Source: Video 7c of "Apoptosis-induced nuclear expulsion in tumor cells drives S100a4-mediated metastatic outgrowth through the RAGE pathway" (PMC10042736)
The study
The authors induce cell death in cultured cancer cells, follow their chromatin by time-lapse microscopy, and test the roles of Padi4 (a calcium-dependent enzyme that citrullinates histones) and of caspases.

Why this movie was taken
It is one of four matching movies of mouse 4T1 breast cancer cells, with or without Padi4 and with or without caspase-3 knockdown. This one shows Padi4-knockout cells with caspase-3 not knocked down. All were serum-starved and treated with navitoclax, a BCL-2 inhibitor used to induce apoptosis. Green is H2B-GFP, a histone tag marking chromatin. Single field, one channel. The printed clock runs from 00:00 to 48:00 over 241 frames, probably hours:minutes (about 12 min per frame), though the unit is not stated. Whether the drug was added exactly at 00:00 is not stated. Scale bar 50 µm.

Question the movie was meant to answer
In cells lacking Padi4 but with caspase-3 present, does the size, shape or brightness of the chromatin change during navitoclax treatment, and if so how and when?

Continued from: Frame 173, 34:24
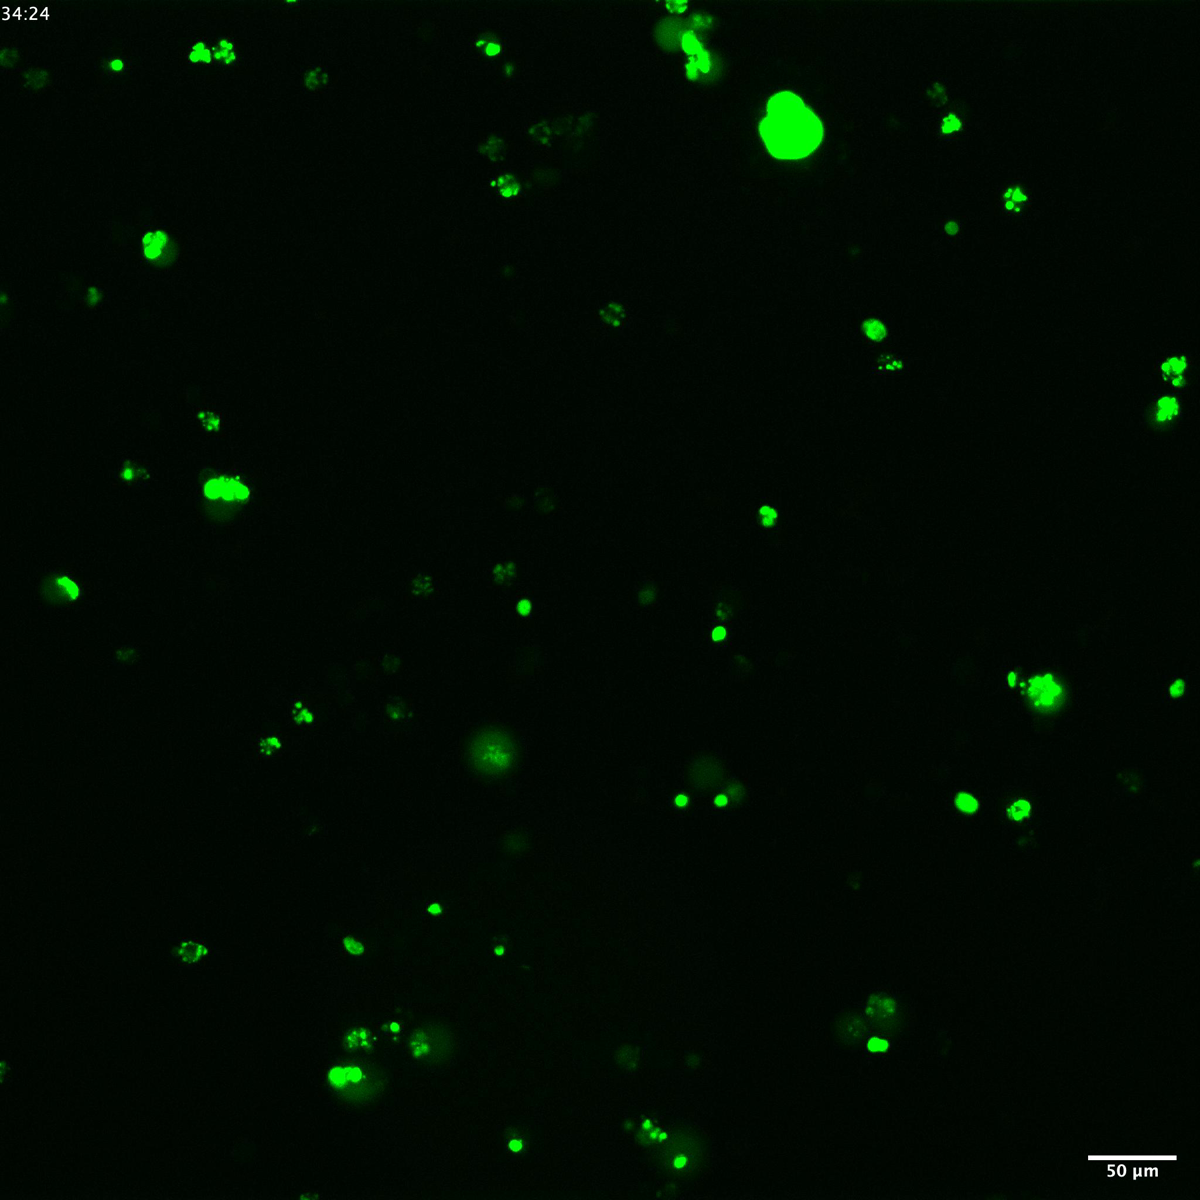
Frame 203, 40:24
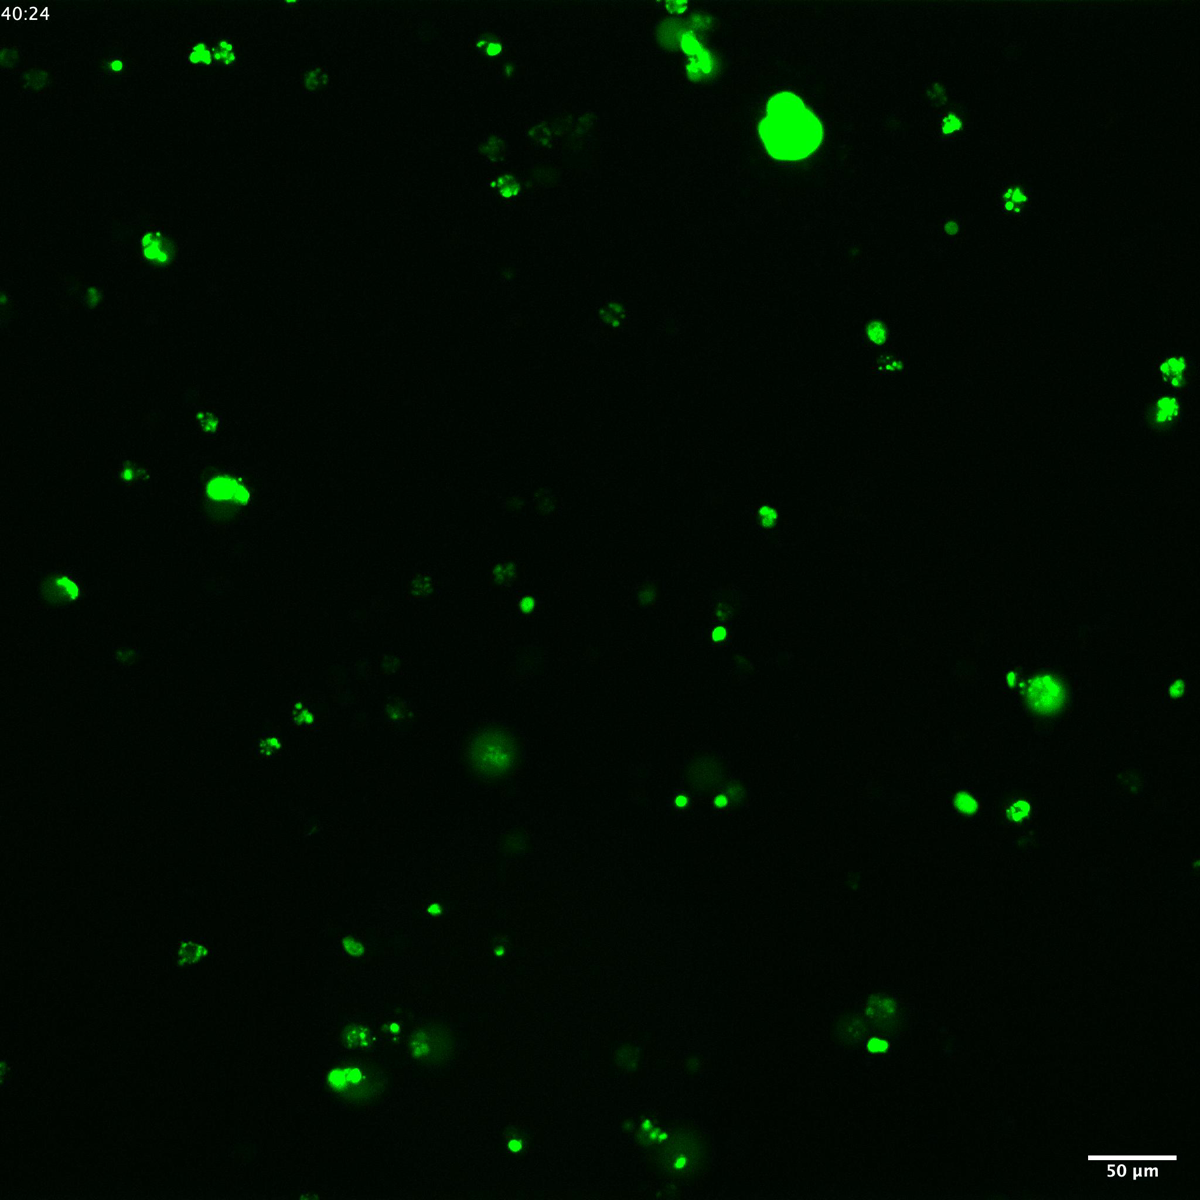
A second large cell is now moving H2B-GFP out of its condensed chromatin into the space around it, without Padi4. In the knobbly nucleus at the right, the haze from 34:24 becomes a rounded halo about 25 µm wide and roughly half again as bright, even though the whole field is dimmer, with grains still resolved inside. Nucleases or proteases are probably releasing chromatin fragments or histones into a ballooned, bounded cell, as in the earlier cloud below the centre. How far the bright lobes themselves have faded is uncertain, because they are saturated and the field-wide dimming adds to it. The cloud below the centre keeps its width, and once that dimming is allowed for its grains have barely changed, so dissolution there has slowed.

The large left nucleus changes differently: its row of bright lobes gathers into one broad, smooth body with a side lobe, while its halo persists. Fusion of condensed pieces or rotation could explain this; the row does not lengthen, so swelling is not shown. The upper-right capped nucleus keeps changing orientation and ends as a compact oval, making the early loosening I considered at 34:24 unlikely. Most other dead cells are unchanged, so chromatin loss remains rare and slow.

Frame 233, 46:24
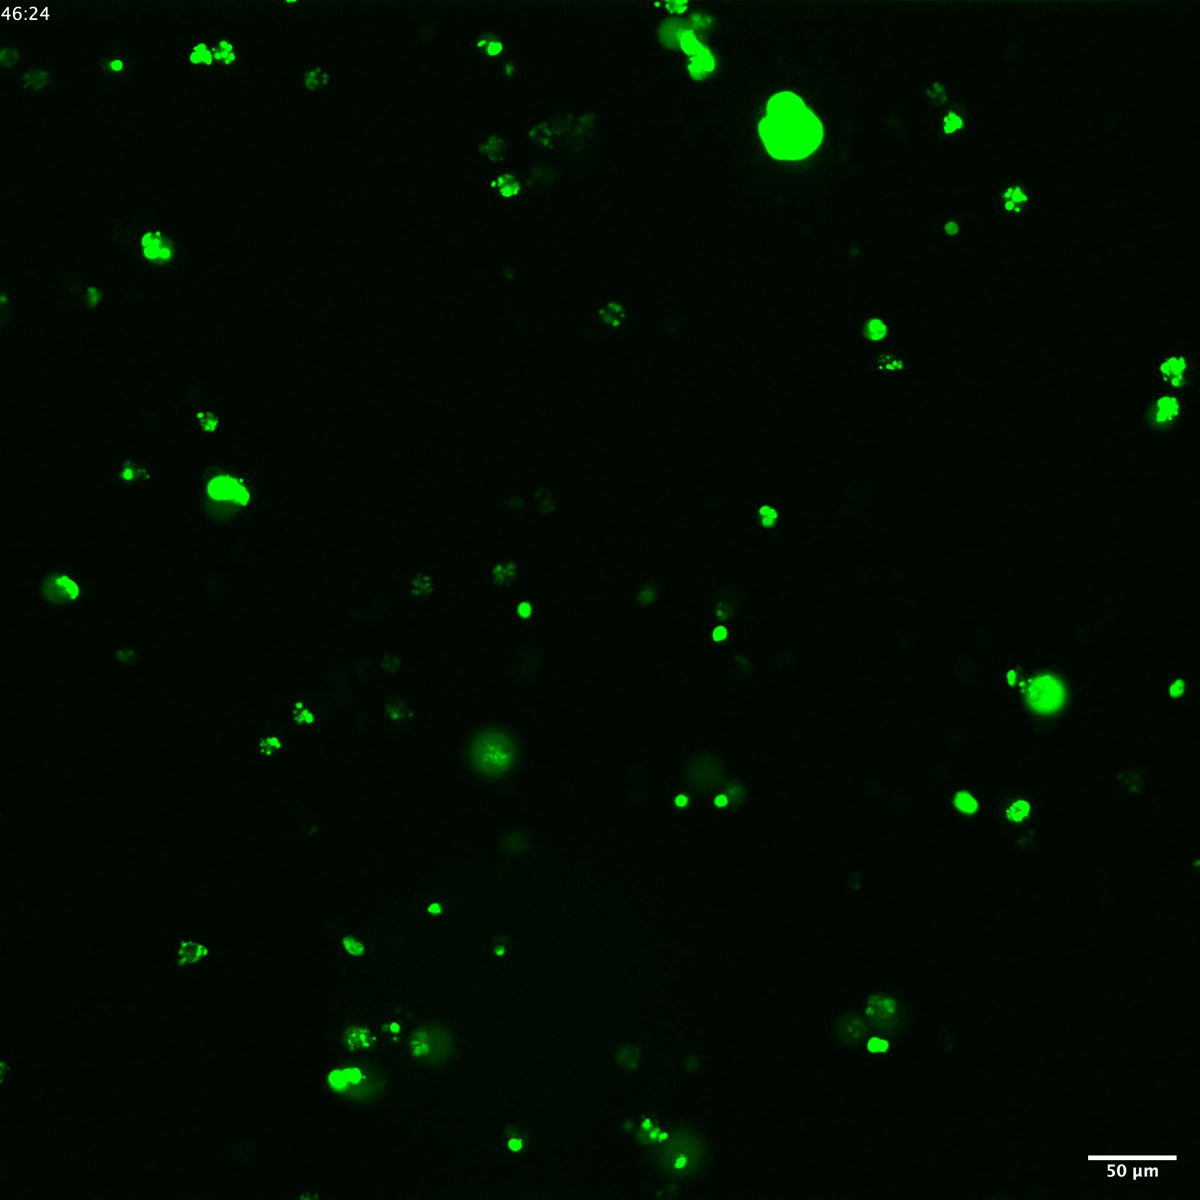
The large cell at the right goes a little further in dispersing its chromatin signal without Padi4, while nearly all other dead cells stay as they were. Between 40:24 and 46:24 it becomes a more even sphere that stays about 25 µm wide, and the small beads beside it remain sharp. H2B-GFP is therefore redistributing within a fixed space, probably as nucleases or proteases free chromatin fragments or histones inside a ballooned cell whose boundary still holds them. The gain is modest: the whole field brightens again in these hours, which saturates the cell's core and hides any grains, and once that is allowed for its outer zone is only about a tenth brighter.

The cloud below the centre keeps its width and still contains faint grains, so its dissolution has slowed or stalled. The upper-right capped nucleus alternates between oval, lobed and round outlines, again favouring turning over swelling. Elsewhere, condensed balls and bead clusters keep their size. Near-complete dispersal of chromatin thus remains confined to a few cells, with no population-wide expansion by 46:24.

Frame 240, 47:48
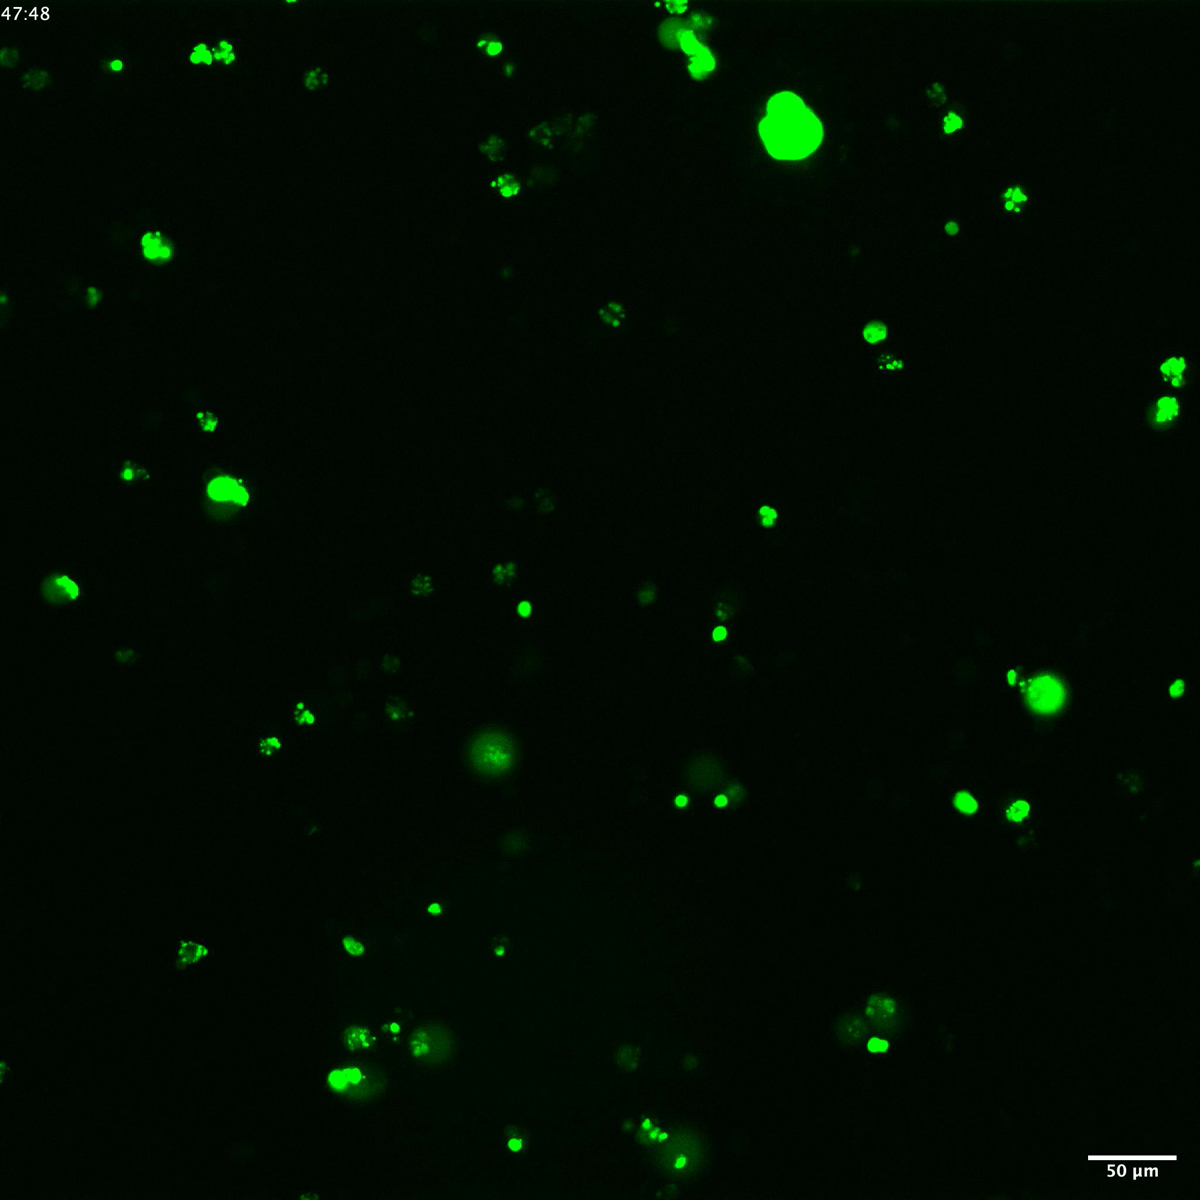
The dead cells are essentially at a standstill: over these 84 minutes nearly every condensed ball, bead cluster and halo keeps its size, shape and brightness. Even the large cell at the right holds its sphere at about 25 µm, with the small beads beside it still sharp, so any further H2B-GFP redistribution is too slow to see here. The cloud below the centre also keeps its width and faint grains.

Only the upper-right capped nucleus visibly changes, shifting by about 2 µm and passing through round, angular and oval outlines before becoming round and mottled again at about 13 µm. This reversal without lasting enlargement again favours a loosely attached, turning cell.

So without Padi4, most chromatin has stayed condensed through 47:48, despite caspase-3 not being knocked down. About fifteen of nearly seventy chromatin bodies now sit in or beside a rounded halo, but in most of these the bright pieces persist, and only a few cells have dissolved them. This is consistent with a need for citrullination in chromatin expansion, which this movie alone cannot prove.

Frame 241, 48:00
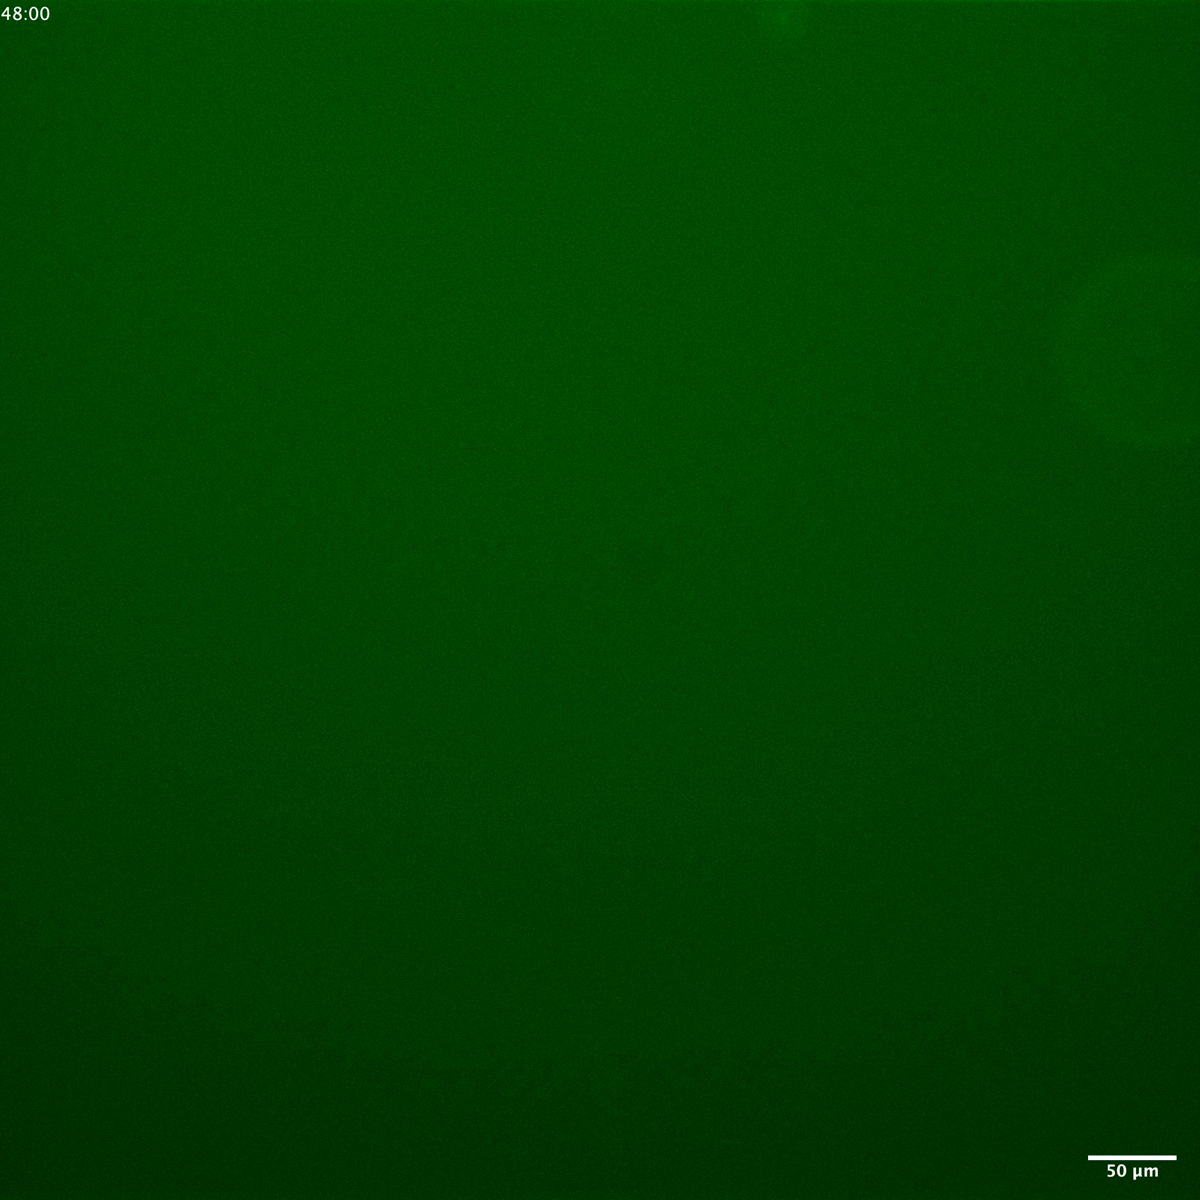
The dead cells cannot be read at 48:00, and nothing here shows that their chromatin suddenly dispersed. Within 12 minutes every condensed ball, bead cluster and halo gives way to a nearly even haze that fades toward the edges, with only a faint broad ring and a dim spot, neither lying where a cell was. H2B-GFP released at once from scattered, separately dying cells that had barely changed for hours is implausible; even simultaneous rupture should leave remnants or local gradients. Simple loss of focus should also leave blurred patches over the brightest cells, and none are there, so a faulty or misplaced image is more likely. That makes 47:48 the last usable view.

By then the Padi4-knockout cells had fragmented and condensed their chromatin early, then mostly kept it compact for two days. Many later leaked some H2B-GFP into rounded haloes, and a few ballooned cells slowly dissolved their chromatin inside a fixed boundary. The dead cells therefore failed to expand their chromatin as a population; whether the missing Padi4 is the reason depends on the matching Padi4-expressing movie.

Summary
Navitoclax blocks BCL-2 relatives. In other cells this frees BAX and BAK to permeabilize mitochondria, which activates caspase-3; CAD and lamin cleavage then condense and break up chromatin. Here, 4T1 nuclei were mostly single smooth or two-lobed bodies about 14 µm wide at 00:12. They became lobed masses or bead clusters cell by cell, mostly by about 02:36, each step taking 12 to 24 minutes; a few smooth bodies never broke up. Caspase-3 probably drove this but was not measured. One central cell expanded to about 26 µm by 03:36, then lost three quarters of its signal within 12 minutes. Fragments then regrouped, and most stayed compact from about 07:12 to 47:48. From 06:24 onward rounded haloes of H2B-GFP appeared one by one, beside about fifteen of nearly seventy bodies by the end, usually with bright chromatin still present. A few cells dissolved their pieces into bounded clouds (by 26:24 below the centre, by 31:24 in a small cell nearby, from 34:24 to 46:24 at the right), resembling secondary necrosis.

The 00:00 image is an exact copy of the one at 12:12, and 48:00 is unreadable; neither should be used.

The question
Yes, chromatin changes, but it does not expand as a population. Within about 2.5 hours it condenses and fragments (00:12 to 02:36), then mostly keeps its size (07:12, 28:24, 47:48): median width is about 14 µm at 00:12 and at 47:36, and the area of bright, packed chromatin falls by about a quarter. The exceptions are the central cell that swelled and burst (02:12 to 03:48) and the late clouds, about 30 µm wide at 28:24 and 25 µm at 46:24.

The matching Padi4-expressing movie looks different: its nuclei also fragment early, but from about 8 hours many turn into smooth, dim, rounded bodies, and bright chromatin area falls by about half by 12:12. The two caspase-3-knockdown movies show little breakup and little loss of bright area (about a tenth). This fits a model in which caspase-3 breaks up the nucleus and Padi4 makes its expansion common, and agrees with other work calling nuclear expulsion by apoptotic tumour cells Padi4-dependent (PMC12317086). It is one field per condition, with saturated bodies, a single plane and field-wide brightness drifts, so it is not proof. Padi4 loss makes expansion rare here, not impossible.

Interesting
First, haloes and clouds keep their width for hours while the chromatin inside fades or blends. Nucleases or proteases may dissolve chromatin inside ballooned cells whose boundary still retains it; dying HeLa cells also swell abruptly and release DNA after apoptotic shrinkage, depending on caspases and calpain (PMC4649531). I am fairly confident that signal redistributes, because haloes brighten as beads fade, but not about the mechanism. A membrane-impermeant DNA dye, a membrane marker and a calpain inhibitor would test it.

Second, the upper-right nucleus forms a rim by 00:36 and a crescent by 05:00, then turns for over 40 hours without clearly fragmenting. Condensation and breakup may be separable, perhaps through weak contraction or CAD activity. I am fairly confident of the persistence, less of the cause. Caspase and CAD activity readouts, with ROCK inhibition of other cells, would test this.

Third, neighbouring nuclei break up at different times although each step is fast. Navitoclax does not block MCL-1 (PMC4021276), so variable MCL-1 or mitochondrial priming could set each cell's delay. The asynchrony is clear; its cause is a guess. Live cytochrome c and caspase reporters, with MCL-1 measurement, would test it.

